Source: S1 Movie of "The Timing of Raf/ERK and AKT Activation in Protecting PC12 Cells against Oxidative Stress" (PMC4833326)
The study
The authors use light-controlled proteins to switch on the Raf/ERK or the AKT signalling pathway at chosen times, and test how the timing of activation bears on cell survival under oxidative stress. The tools use a light-sensitive protein pair from plants, CRY2 and CIB1.

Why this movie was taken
It is part of the characterisation of the Raf tool, in a live NIH 3T3 mouse fibroblast expressing both parts. Red (Texas Red channel) is CRY2-mCherry-Raf1, the light-responsive part carrying the kinase Raf1. Green is CIB1-GFP-CAAX, whose CAAX motif anchors it to the plasma membrane. Layout: red on the left with a printed clock; green on the right in the first frame, while the right half is black in the last frame. Epifluorescence, 100x oil objective; pulsed blue light through the GFP filter cube is used for stimulation. 12 frames, clock 0 to 55 s, so about 5 s apart if evenly spaced. Scale bar 20 µm.

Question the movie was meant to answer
Does the distribution of the red protein within the cell change during blue-light stimulation, and if so where and how soon?

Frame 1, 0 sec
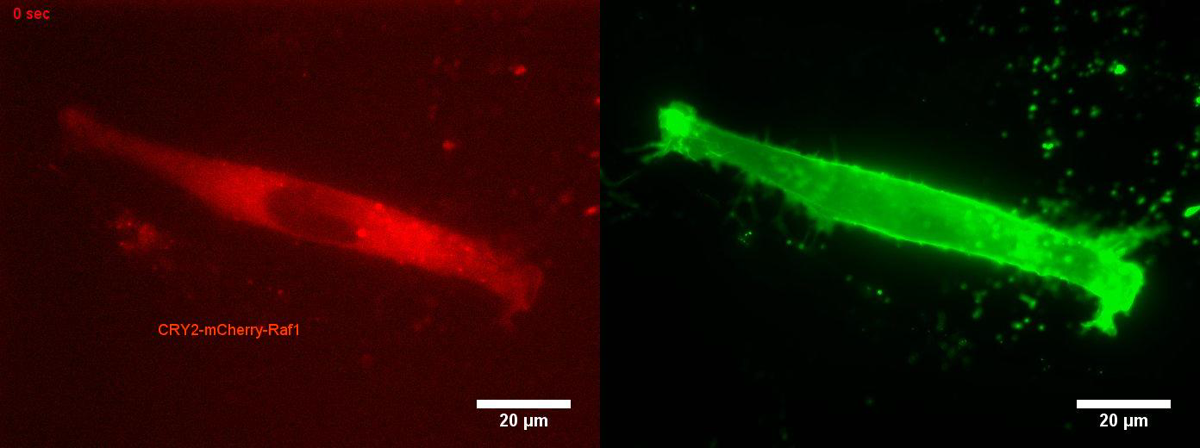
This fibroblast carries a light-operated version of the step that normally starts Raf/ERK signalling. In other work, growth factors load Ras with GTP, Ras draws Raf from the cytosol to the plasma membrane, and Raf activated there, partly by dimerising, phosphorylates MEK, which phosphorylates ERK. Here CIB1-GFP-CAAX is the membrane dock, held by its lipidated tail. Blue light excites the flavin in CRY2, which then binds CIB1 within seconds and also tends to self-associate, so it should carry Raf1 to the membrane without a growth factor. The movie tests that relocation, not ERK activity itself.

At 0 s the two halves still look largely unpaired. CRY2-mCherry-Raf1 fills the cytoplasm, is depleted to about half the cytoplasmic signal over the oval nucleus, probably because the fusion is too large to diffuse in freely, and shows no clear rim along the flanks. CIB1-GFP-CAAX instead traces the cell margin, fine protrusions and the spread, probably folded membrane at both ends, where Raf1 is faint because there is little cytoplasm.

Two compact Raf1 spots, at the nuclear edge and the nearby flank, are already present. The one at the nuclear edge has no clear CIB1 partner, so it is probably a pre-existing assembly or vesicle. Exciting GFP also excites CRY2, so this Raf1 pattern is the baseline only if recorded before the CIB1 image.

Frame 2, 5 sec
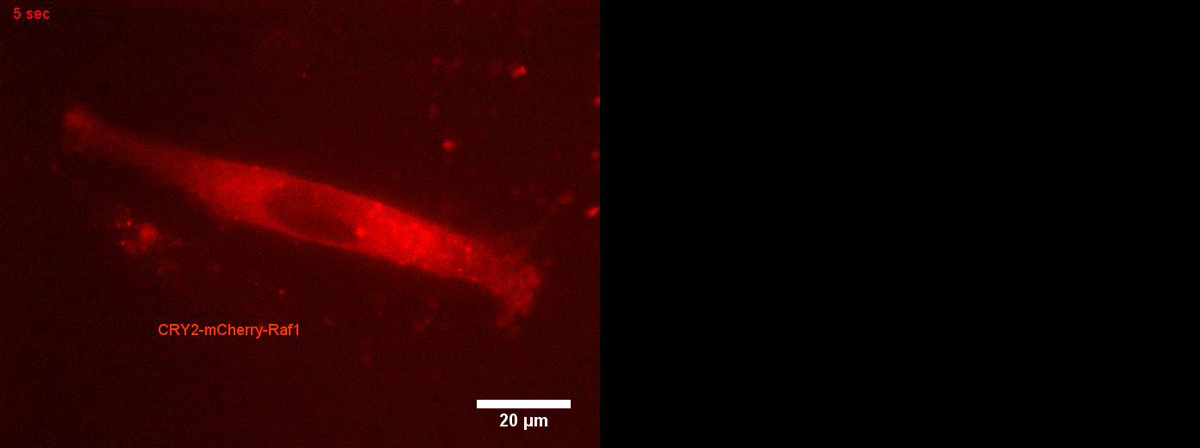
CRY2-mCherry-Raf1 has begun moving to the membrane within about 5 s. Both of the fibroblast's ends, where Raf1 was faint at 0 s, have brightened, the narrower by about a third and the broader by about a tenth, with ragged edges at the broader end where CIB1-GFP-CAAX was dense. The flanks respond in the same interval: a rim is starting to stand out there, most clearly beside the nucleus on one side. That match suggests light-excited CRY2 is docking on CIB1 over much of the membrane at once, and the change suggests the 0 s Raf1 pattern was at or near baseline. Other CRY2-CIB1 tools also reach the plasma membrane in under 10 s (PMC5309899).

Recruitment is still partial. The cytoplasm beside the nucleus has lost only about 4 to 10% of its signal and the nucleus stays depleted. The ends are easier to notice because little cytoplasm lies there to hide docked Raf1. The spots near the nucleus were already there at 0 s, so this light exposure has not newly clustered CRY2 there. CIB1 has no image here, so its blank panel does not mean the dock has gone.

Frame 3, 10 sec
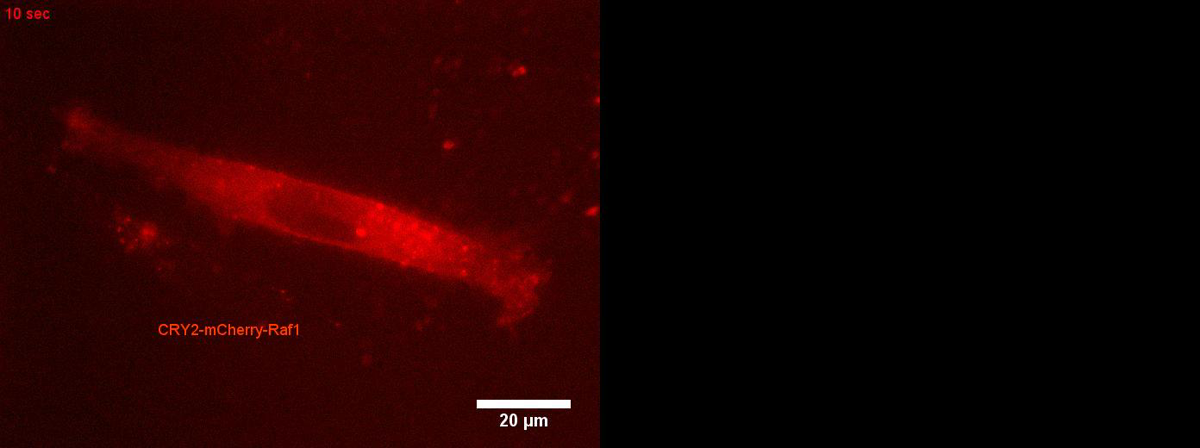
CRY2-mCherry-Raf1 is still leaving the cytosol, and its soluble pool is now visibly draining. The cytoplasm has lost about 22% of its starting signal on the narrower-end side of the nucleus and about 12% on the other, while the membrane at the fibroblast's two ends holds what it gained and the cell's total signal is nearly unchanged. Bleaching would dim everything together, so this supports capture by CIB1-GFP-CAAX. The flanks beside the nucleus are now outlined by a rim with roughly half the contrast it will need to look sharp and continuous.

The nucleus stands out less, because the cytoplasm around it has faded while the signal over the nucleus has not; Raf1 need not have entered. As the diffuse pool thins, small perinuclear spots become distinct, so many are probably being unmasked. The two largest, at the nuclear edge and the nearby flank, have been present since 0 s. Others may be growing as Raf1 docks on CIB1-bearing endomembranes or CRY2 self-associates; this channel cannot separate those.

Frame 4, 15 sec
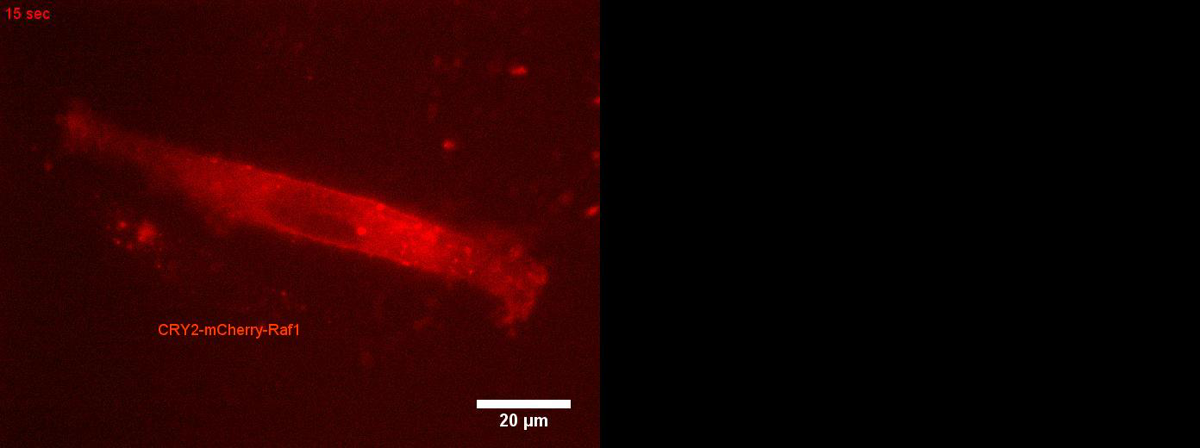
CRY2-mCherry-Raf1 keeps building up on the fibroblast's flanks and ends together, which suggests that CIB1-GFP-CAAX is capturing it over much of the plasma membrane. The rim that began to form at 5 s has sharpened on both sides of the nucleus, where the membrane is seen edge-on, and the broader end has filled out into a brighter, ragged fan. Raf1 needs only a few seconds to diffuse across a cell this narrow, so light-driven binding and free dock sites probably matter as much as travel.

The cytoplasm loses only a few per cent more in this interval, a smaller step than the one before. The signal over the nucleus has risen slightly, by about 10 to 15% since 0 s, while the cytoplasm fell. The simplest reading is Raf1 docked on the membrane above and below the nucleus, although epifluorescence cannot exclude a little entry.

The two large spots persist. The smaller ones toward the broader end have rearranged with no clear change in overall prominence, so steady CRY2 clustering is not supported here.

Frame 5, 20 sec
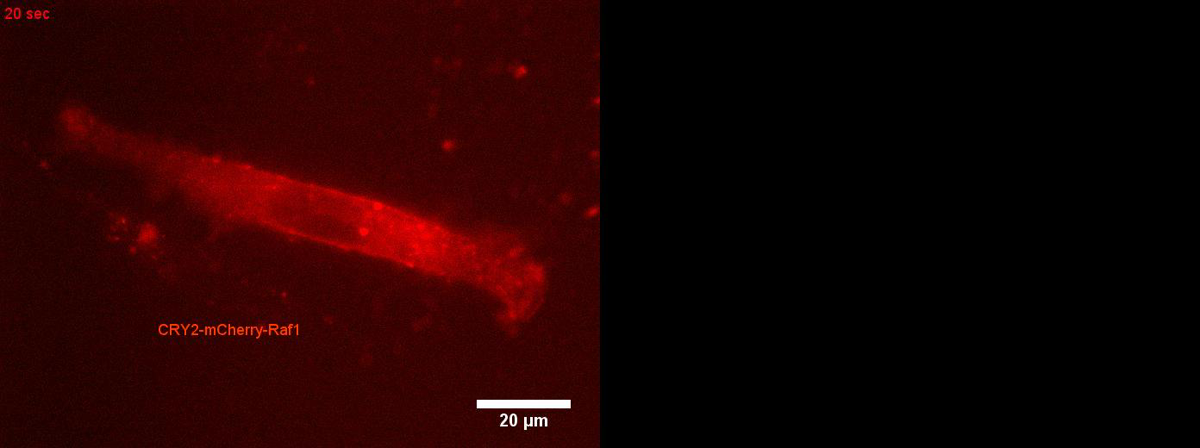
CRY2-mCherry-Raf1 continues to shift from cytosol to membrane, but this step looks smaller than the first ones. The cytoplasm on both sides of the nucleus has dimmed a little further, while the rim along both flanks stays sharp and now stands out more clearly. The broader end keeps or gains signal, especially along its outer margin. Slowing would fit a shrinking free Raf1 pool or fewer vacant CIB1-GFP-CAAX docks; the movie cannot say which.

Both ends look more compact and less ragged than at 15 s. Their membrane may be ruffling or folding, but a small focus change could do the same, and five seconds is too short to credit this to ERK signalling.

The spot at the nuclear edge and another by the nearby flank persist, while the smaller ones toward the broader end have rearranged. That suggests mobile vesicles or focus changes more than progressive CRY2 clustering.

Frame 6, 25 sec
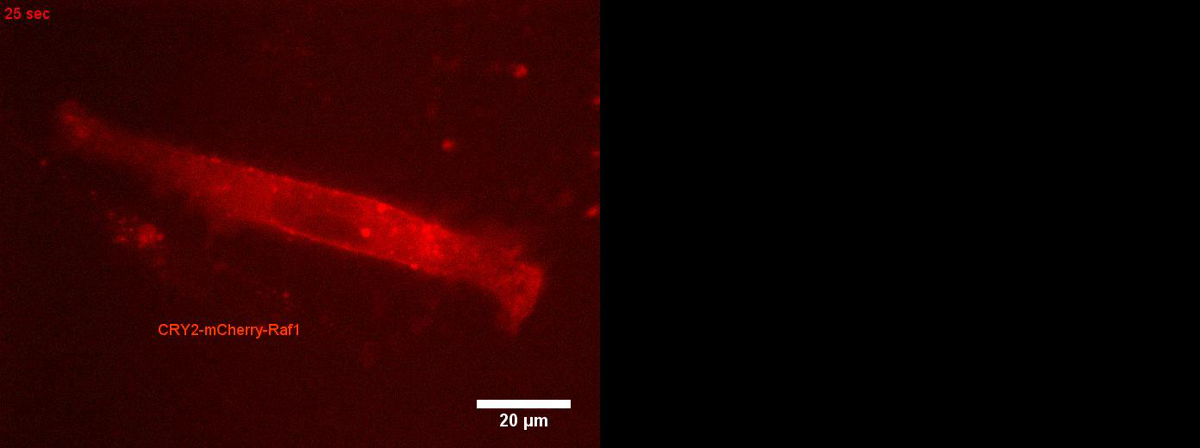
CRY2-mCherry-Raf1 seems to be nearing a balance between cytosol and membrane. The rim along both of the fibroblast's flanks is as sharp as at 20 s, or slightly sharper. The cytoplasm on the narrower-end side of the nucleus has barely dimmed further, while the side toward the broader end has lost another 5 to 7%, so the two sides drain at somewhat different rates. CRY2-CIB1 pairs have a half-life of about 5 to 6 min in the dark in other work (PMC10656424), so Raf1 captured early should stay docked while new capture slows. The remaining diffuse signal could be unbound Raf1, as when docks saturate in other CRY2-CIB1 cells (PMC10656424), or Raf1 docked on membrane above and below the focal plane.

The broader end is now a smoother, more even fan with fewer separate grains. Its membrane may have spread or refolded, but a small focus change would also blur the grains.

The spots at the nuclear edge and nearby flank persist almost in place, and one on the opposite flank is more distinct. Patches toward the broader end look more grouped, which could reflect clustered vesicles or CRY2 self-association; one interval cannot decide.

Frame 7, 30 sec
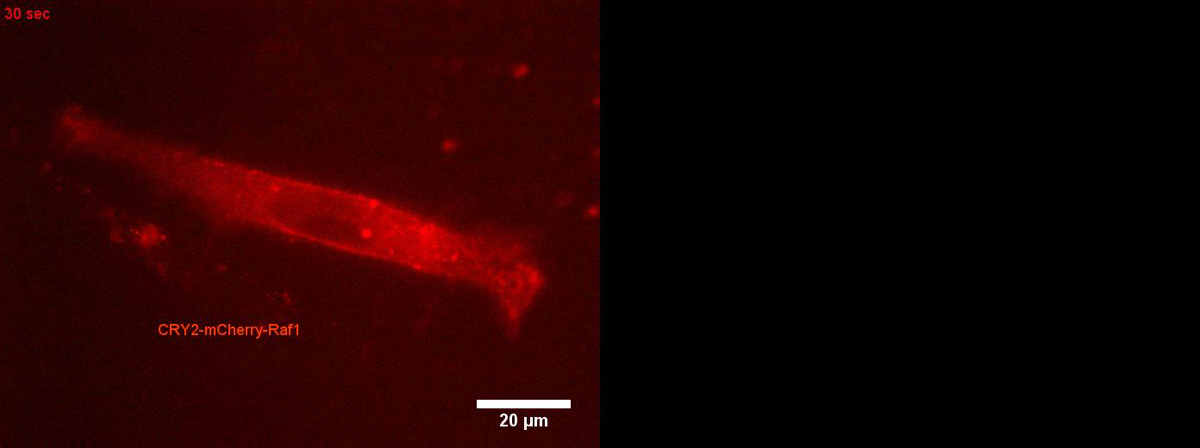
CRY2-mCherry-Raf1 holds most of its new membrane distribution, with little further net transfer. The rim along both flanks beside the nucleus remains continuous and sharp, and the cytoplasm around it changes by only a few per cent. This supports the near-balance suggested at 25 s: CIB1-GFP-CAAX probably retains the Raf1 it has captured while few new molecules arrive.

The fibroblast's ends change shape more than brightness. The even fan at the broader end has become curved, brighter ridges around dimmer patches, and the narrower end also shows a more defined hooked edge. Docked Raf1 is probably reporting membrane folds or ruffles there, although a small focus change could also bring folds into view.

The nuclear-edge spot stays within a fraction of a micrometre, but the flank spot has shifted about 2 µm along the cell edge toward the narrower end. Such a step in 5 s would fit a transported vesicle, though one spot fading as a neighbour appears would look the same. The grouped patches toward the broader end have blurred together while a separate spot stands out nearer that end, which weakens the 25 s hint of progressive CRY2 clustering.

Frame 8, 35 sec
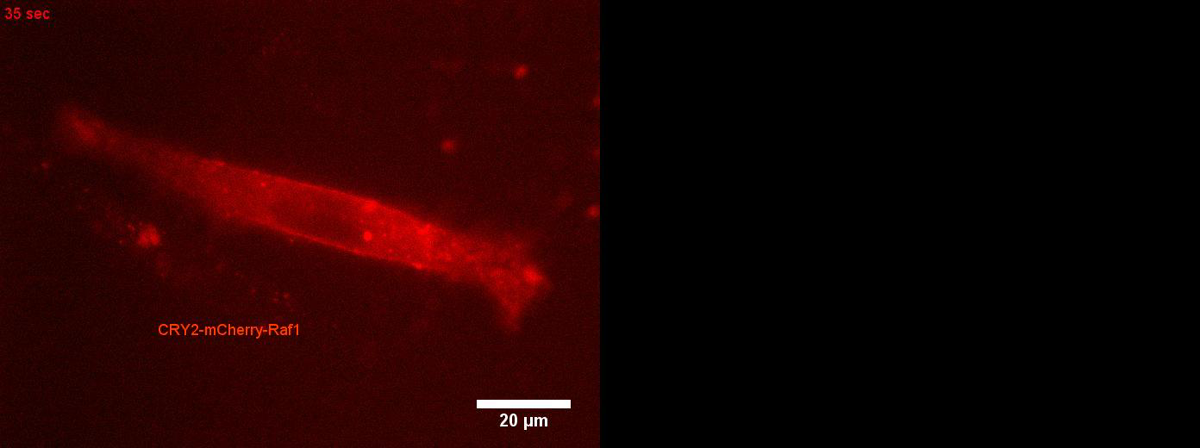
CRY2-mCherry-Raf1 stays docked with no clear further net transfer. The rim continues along both flanks beside the nucleus, and the cytoplasm toward either end is within about 2% of its 30 s level. This second near-static interval fits a plateau, with CIB1-GFP-CAAX probably holding what it caught early.

The nucleus is now at its least distinct, because signal over it has crept up by about 15% since 0 s while the cytoplasm beside it has lost about a third. Raf1 docked on the membrane above and below the nucleus would do this without any import.

The broader end lost fine detail: most of its curved ridges merged into a smoother fan, and the hook at the narrower end blurred. Some debris blurred too, so part of this is focus, and the 30 s ridges are weaker evidence for active ruffling than I suggested. One bright patch stays close behind the fan's outer margin, probably a local membrane fold.

The nuclear-edge spot persists, the flank spot is more diffuse, and the separate spot nearer the broader end is no longer distinct, so progressive CRY2 clustering remains unsupported.

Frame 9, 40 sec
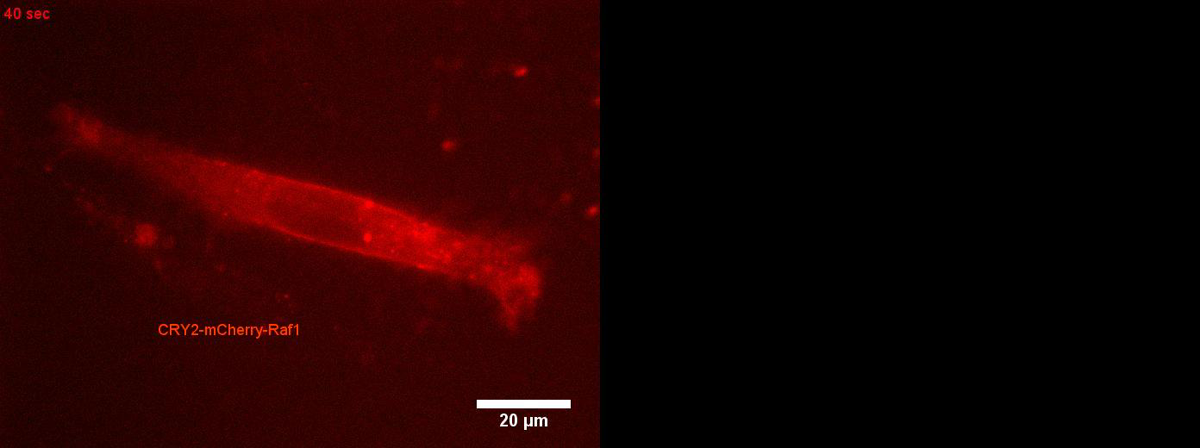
CRY2-mCherry-Raf1 remains at its plateau, with the captured kinase still on the membrane and no clear further loss from the cytosol. The rim is thin and continuous on both flanks. The nuclear outline is somewhat clearer than at 35 s, but debris has blurred on one side of the cell and sharpened on the other, so the focal plane may have tilted or shifted locally. Small changes in crispness therefore need not mean more docking.

The broader end has regained curved, bright ridges around dimmer patches. The patch of docked Raf1 that lay just behind its outer margin has spread and shifted inward by nearly 1 µm, while the margin itself has retreated less. This may be a membrane fold beginning to move back from the edge, but the step is small and focus is changing.

The nuclear-edge spot persists and the flank spot is compact again. Several spots are distinct toward the broader end, but their repeated reappearance fits vesicles crossing the focal plane better than steady CRY2 clustering.

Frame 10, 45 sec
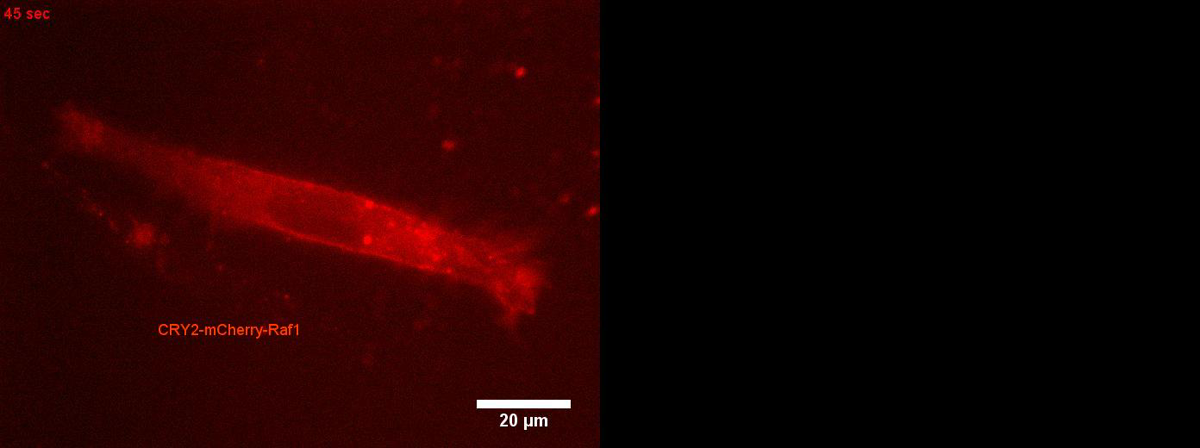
CRY2-mCherry-Raf1 stays at its plateau on the membrane, with no clear further loss from the cytosol over this interval. Debris on the substrate has sharpened on both sides of the cell and fine extensions reappear beside the broader end, so focus has probably moved toward the substrate. The rim on both flanks nevertheless stays thin and continuous. Its survival through such focus changes argues that CIB1-GFP-CAAX is really holding Raf1 there.

The main change is at the broader end. Its bright patch of docked Raf1 has moved inward again, by about 1 µm, and now sits clearly behind the outer margin, which has hardly moved. Two inward steps in succession fit a membrane fold travelling back from the edge, as ruffles do in other fibroblasts, better than focus alone. Without a membrane or actin marker this stays probable only, and nothing here ties it to ERK signalling.

The nuclear-edge spot has drifted about 0.6 µm and the flank spot has not moved; they could be slow-moving endomembranes or stable CRY2 assemblies. Other spots toward the broader end have sharpened or rearranged, without a clear overall increase that would indicate progressive clustering.

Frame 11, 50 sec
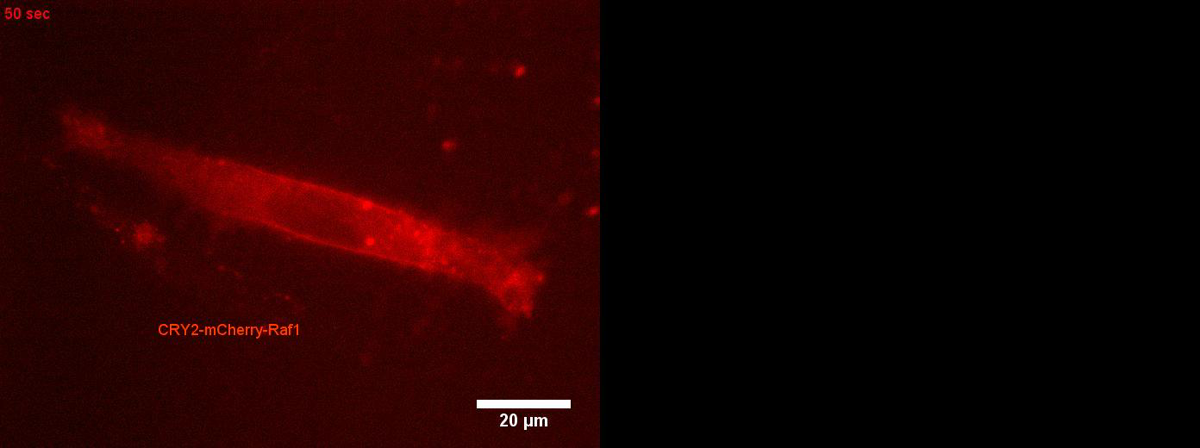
CRY2-mCherry-Raf1 stays at its plateau, with the rim still continuous along both of the fibroblast's flanks and little further loss from the cytoplasm. CIB1-GFP-CAAX is therefore probably still holding what it caught early, with any release balanced by recapture.

The bright patch at the broader end has moved inward a third time, by about 1.3 µm, while the outer margin stays where it was. It has now travelled about 3 µm in 15 s, or roughly 13 µm/min, always away from the edge. It forms part of a ring-like ridge around a dimmer patch, and a small bright point is left at the outer corner. Focus differs across the field, with debris sharper in some places and softer in others, but steady inward travel is hard to get from focus alone. A membrane fold moving back as a ruffle is the likeliest reading.

The nuclear-edge and flank spots remain compact, with at most a submicrometre shift in opposite directions, hinting at independent endomembranes or CRY2 assemblies. Smaller spots toward the broader end have partly blurred together, so progressive clustering is still unsupported.

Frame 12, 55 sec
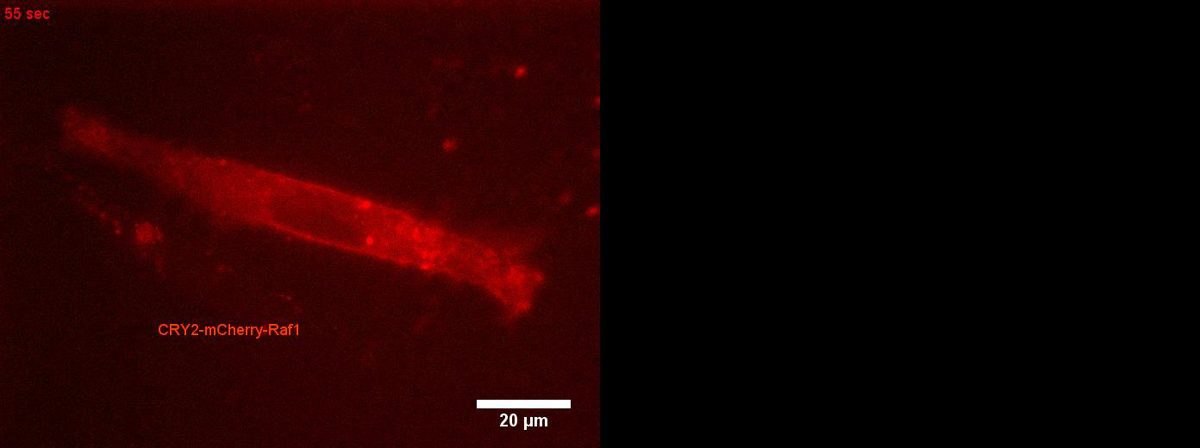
CRY2-mCherry-Raf1 ends the movie still at its membrane plateau, with the rim continuous along both flanks beside the nucleus. Recruitment was under way at the fibroblast's ends and flanks by 5 s, had a sharp rim by 15 s, and had mostly levelled off by 20 to 25 s. The cytoplasm keeps about 64 to 73% of its starting signal, so capture by CIB1-GFP-CAAX may be incomplete, though docked Raf1 above and below focus also contributes. The nucleus stays dimmer than the cytoplasm. The cell's total signal fell only about 8% over the movie, mostly late, so bleaching explains little of the cytoplasmic loss.

The ridges at the broader end have become a compact patch. Its inward movement has slowed to about 0.4 µm in this interval, as if the fold were stopping or flattening.

The two persistent spots have barely moved since 50 s, but since 0 s each has drifted about 2.5 µm, in opposite directions along the cell, so they are mobile and separate. Spots toward the broader end have regrouped without a clear net gain.

Relocation places Raf1 where it could signal, but this movie shows neither ERK activity nor release in the dark, and the final CIB1 distribution is not imaged.

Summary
This fibroblast carries a light-operated substitute for Ras-driven Raf recruitment. Blue light excites CRY2, which binds CIB1-GFP-CAAX at the plasma membrane and brings Raf1 with it. At 0 s, CRY2-mCherry-Raf1 filled the cytoplasm, was depleted from the nucleus and showed no clear rim along the flanks, while CIB1 already outlined the cell and was dense at both ends. By 5 s, Raf1 signal had risen at the ends and along the flanks. By 10 s, the cytoplasm had lost about 12 to 22% of its signal while the cell's total hardly changed, which bleaching alone would not produce. By 15 s, a sharp rim lined both flanks. Transfer had mostly levelled off by 20 to 25 s, with cytoplasmic signal down by about a quarter to a third, and the rim lasted to 55 s. Dark half-lives of about 5 to 6 min for CRY2-CIB1 in other work (PMC10656424) would allow that even between light pulses. From 35 to 50 s a bright fold at the broader end moved about 3 µm inward from a nearly still margin, probably a ruffle. The movie shows relocation, not ERK activity.

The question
Yes. CRY2-mCherry-Raf1 moves from the cytoplasm to the cell periphery, matching where CIB1-GFP-CAAX lay at 0 s. The change is measurable at the ends and flanks by 5 s, obvious as a rim by 10 to 15 s, and has mostly levelled off by 20 to 25 s. The frames at 0, 15 and 30 s show it best; those at 40 and 55 s show that it lasts. The movie answers where and roughly how soon clearly, to within one 5 s interval. It answers only partly how complete the shift is and whether CIB1 binding causes it: epifluorescence mixes cytosol with upper and lower membrane, and this movie has no dark or CIB1-lacking control.

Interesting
1. Two compact spots, at the nuclear edge and nearby flank, are present from 0 s to the end and drift about 2.5 µm in opposite directions. They were therefore not formed during the movie. The nuclear-edge spot had no clear CIB1 partner at 0 s, which favours an assembly or vesicle not rich in CIB1; the flank spot lies on the CIB1 rim and cannot be judged. Their persistence is fairly certain, their identity is not. Simultaneous CIB1 and organelle-marker imaging, and cells lacking CIB1, would separate these.

2. Diffuse Raf1 signal remains at the plateau, and signal over the nucleus rises by about 15% by 35 s while the cytoplasm falls. The rise probably reflects Raf1 docked above and below the nucleus, so some diffuse signal elsewhere may be docked too. Docks may also be saturated, as reported in other CRY2-CIB1 cells (PMC10656424), or some CRY2 unexcited. Confidence is low that a free pool remains. Confocal sectioning or FRAP would test for one; varying light dose and CIB1-to-CRY2 ratio would show what limits capture.

3. A bright patch at the broader end travels inward at roughly 13 µm/min between 35 and 50 s. The movement is moderately sure, because it is one-directional while focus varies; that it is a ruffle, or has anything to do with Raf1, is a guess. A membrane dye with an actin marker, compared before light and with a CRY2 fusion lacking Raf1, would test both.

